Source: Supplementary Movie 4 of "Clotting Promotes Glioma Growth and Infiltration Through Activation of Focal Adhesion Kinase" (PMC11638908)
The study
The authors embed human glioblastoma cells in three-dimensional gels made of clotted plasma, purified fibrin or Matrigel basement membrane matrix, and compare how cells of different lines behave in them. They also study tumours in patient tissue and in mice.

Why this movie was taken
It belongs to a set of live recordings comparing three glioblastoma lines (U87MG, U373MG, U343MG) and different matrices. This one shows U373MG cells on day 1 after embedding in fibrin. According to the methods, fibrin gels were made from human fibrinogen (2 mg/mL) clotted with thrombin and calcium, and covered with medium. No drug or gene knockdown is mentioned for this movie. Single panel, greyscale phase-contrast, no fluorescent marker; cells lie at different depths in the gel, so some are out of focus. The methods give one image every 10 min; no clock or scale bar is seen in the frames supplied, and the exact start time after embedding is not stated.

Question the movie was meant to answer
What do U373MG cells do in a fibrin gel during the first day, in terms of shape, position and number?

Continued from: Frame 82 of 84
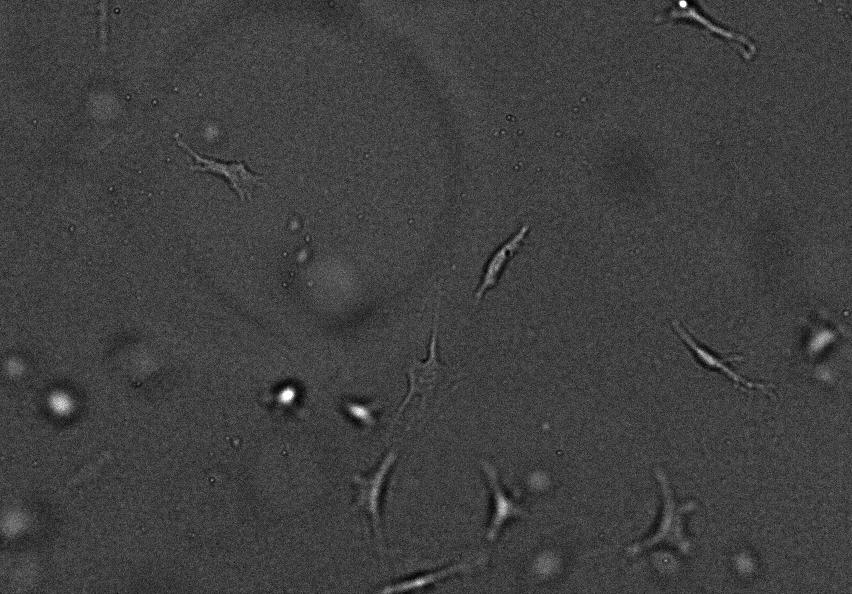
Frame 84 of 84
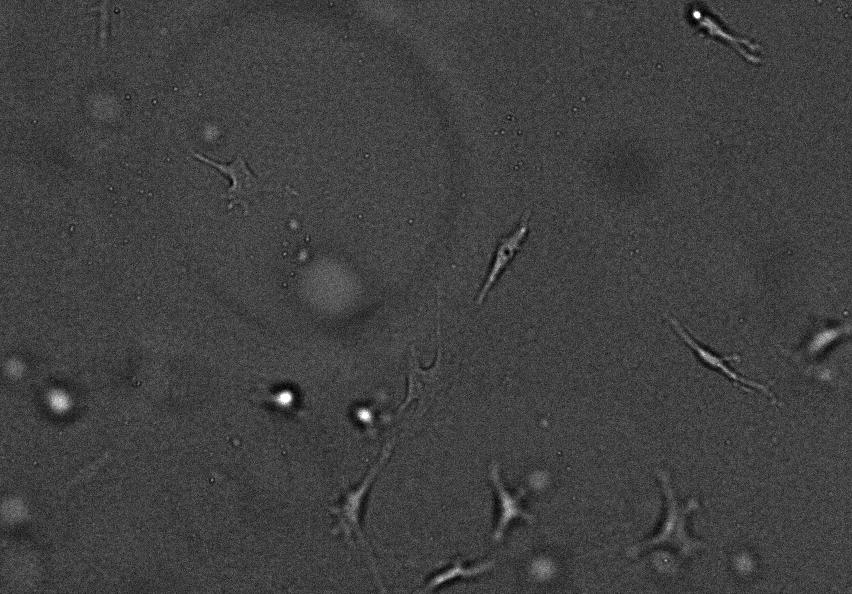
The doublet's two former partners stay off their spread hold, and the second now rounds too, over about two images. Release of adhesions with cortical contraction could do this. Mitosis is possible for either cell, but the recording ends without daughters, and their shared recoil makes loss of tension as plausible.

Around them, mesenchymal remodelling continues. The longer daughter sends out a thin process, then draws in its opposite end as its body shifts toward the new side. The slender daughter stretches both ends, one back toward the thin flat cell, which forks its upper process. Near the recently divided group, a stretched cell meets its neighbour's foot, then shortens and loses the contact. A compact cell at the side edge spreads into a crescent, while the far round cell stays round.

Over the recording, then, many U373MG cells spread, migrate with frequent reversals and sometimes divide: two divisions are well supported, and an earlier one is likely. The circular zone, now about ten rounded-cell widths across, persists. It widened early and then slowed, and loose bodies moved freely inside it, so these cells probably also dissolved fibrin locally, although nothing here reports proteolysis directly.

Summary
Glioblastoma cells in a fibrin clot probably use integrin grip, actin-driven protrusion and myosin contraction to spread and move; the movie shows only the resulting behaviour. Times assume 10 min per image from the first frame and no recording gap, although one early abrupt step makes a gap possible. At the start most cells are compact and round. By about 1.8 h several have extended processes, and by 3.7 h some bodies follow them. From about 2.5 h a faint circular boundary is seen around one group; it widens to nearly ten rounded-cell widths by 8.5 h, then slows. A doublet tumbles loose inside it, so fibrin is probably being dissolved there. One round cell divides at about 3.8 h; its daughters are clearly separate by 9.3 h and migrate, one reversing at about 10.2 h. Another is round by 10.0 h, pinches at 11.2 h and yields two spread daughters by 11.8 h. An earlier division, before 1.8 h, is likely. Contacts form and break repeatedly. The doublet stops at the boundary, begins to spread there, is fully spread by 12.7 h, then recoils at about 13.0 h and parts by 13.2 h. The tripolar cell keeps remodelling its processes while its body barely moves. By 13.8 h most in-focus cells are elongated or branched, but a few remain round.

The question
U373MG cells change from mostly round to spindle-shaped or branched, and this is answered clearly (frames 1, 34 and 84). Position is answered partly. Several cells migrate with reversals (frames 57–84) while the tripolar cell stays almost in place; the doublet's earlier travel (frames 24–52) looks passive, and movement in depth is not measured. Number is also answered partly. Two divisions are well supported (frames 23–57 and 60–72) and a third is likely (frames 1–12), but cells also enter the field or focal plane, so the larger final count is not a growth rate. The recording covers about 14 h, not a full day. In the paper's day-1 fibrin movies of U87MG and U343MG, and U87MG in Matrigel, no such widening circular boundary is evident; each is a single field, so this does not establish a difference between lines.

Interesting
1. A circular zone widens around cells, and loose bodies inside it hop about half a cell width per image while blurred cells well outside stay still (frames 12–52). Local fibrin dissolution fits. In other work uPA bound to its receptor activates plasminogen to fibrin-degrading plasmin [PMC8833673], and aprotinin blocks cell-mediated fibrin degradation in 3D culture [PMC5809876]. Confidence in the widening and in the free movement is good, in the cause moderate; a bubble or optical edge is not excluded. Test with fluorescent fibrinogen, with and without aprotinin or plasminogen-depleted gel.

2. The doublet stops at the boundary and spreads there, beside the slender daughter, so that both form a strand along the margin (frames 52–69); its two cells later recoil in the same image interval (frames 78–80). Firmer fibrin at the edge could offer grip and guidance, and its failure could release both cells. Confidence in the placement is good, in the cause low; contact with the daughter is an alternative. Test with labelled fibrin and laser cutting between paired cells.

3. Daughters of the later division respread within about 40 min of the waist stage (frames 68–72), whereas some cells stay round for hours. Daughters may inherit adhesions or a remodelled pocket. Confidence in the speed is good, in the cause low. Test by imaging paxillin and fibrin through many divisions, with and without plasmin inhibition.

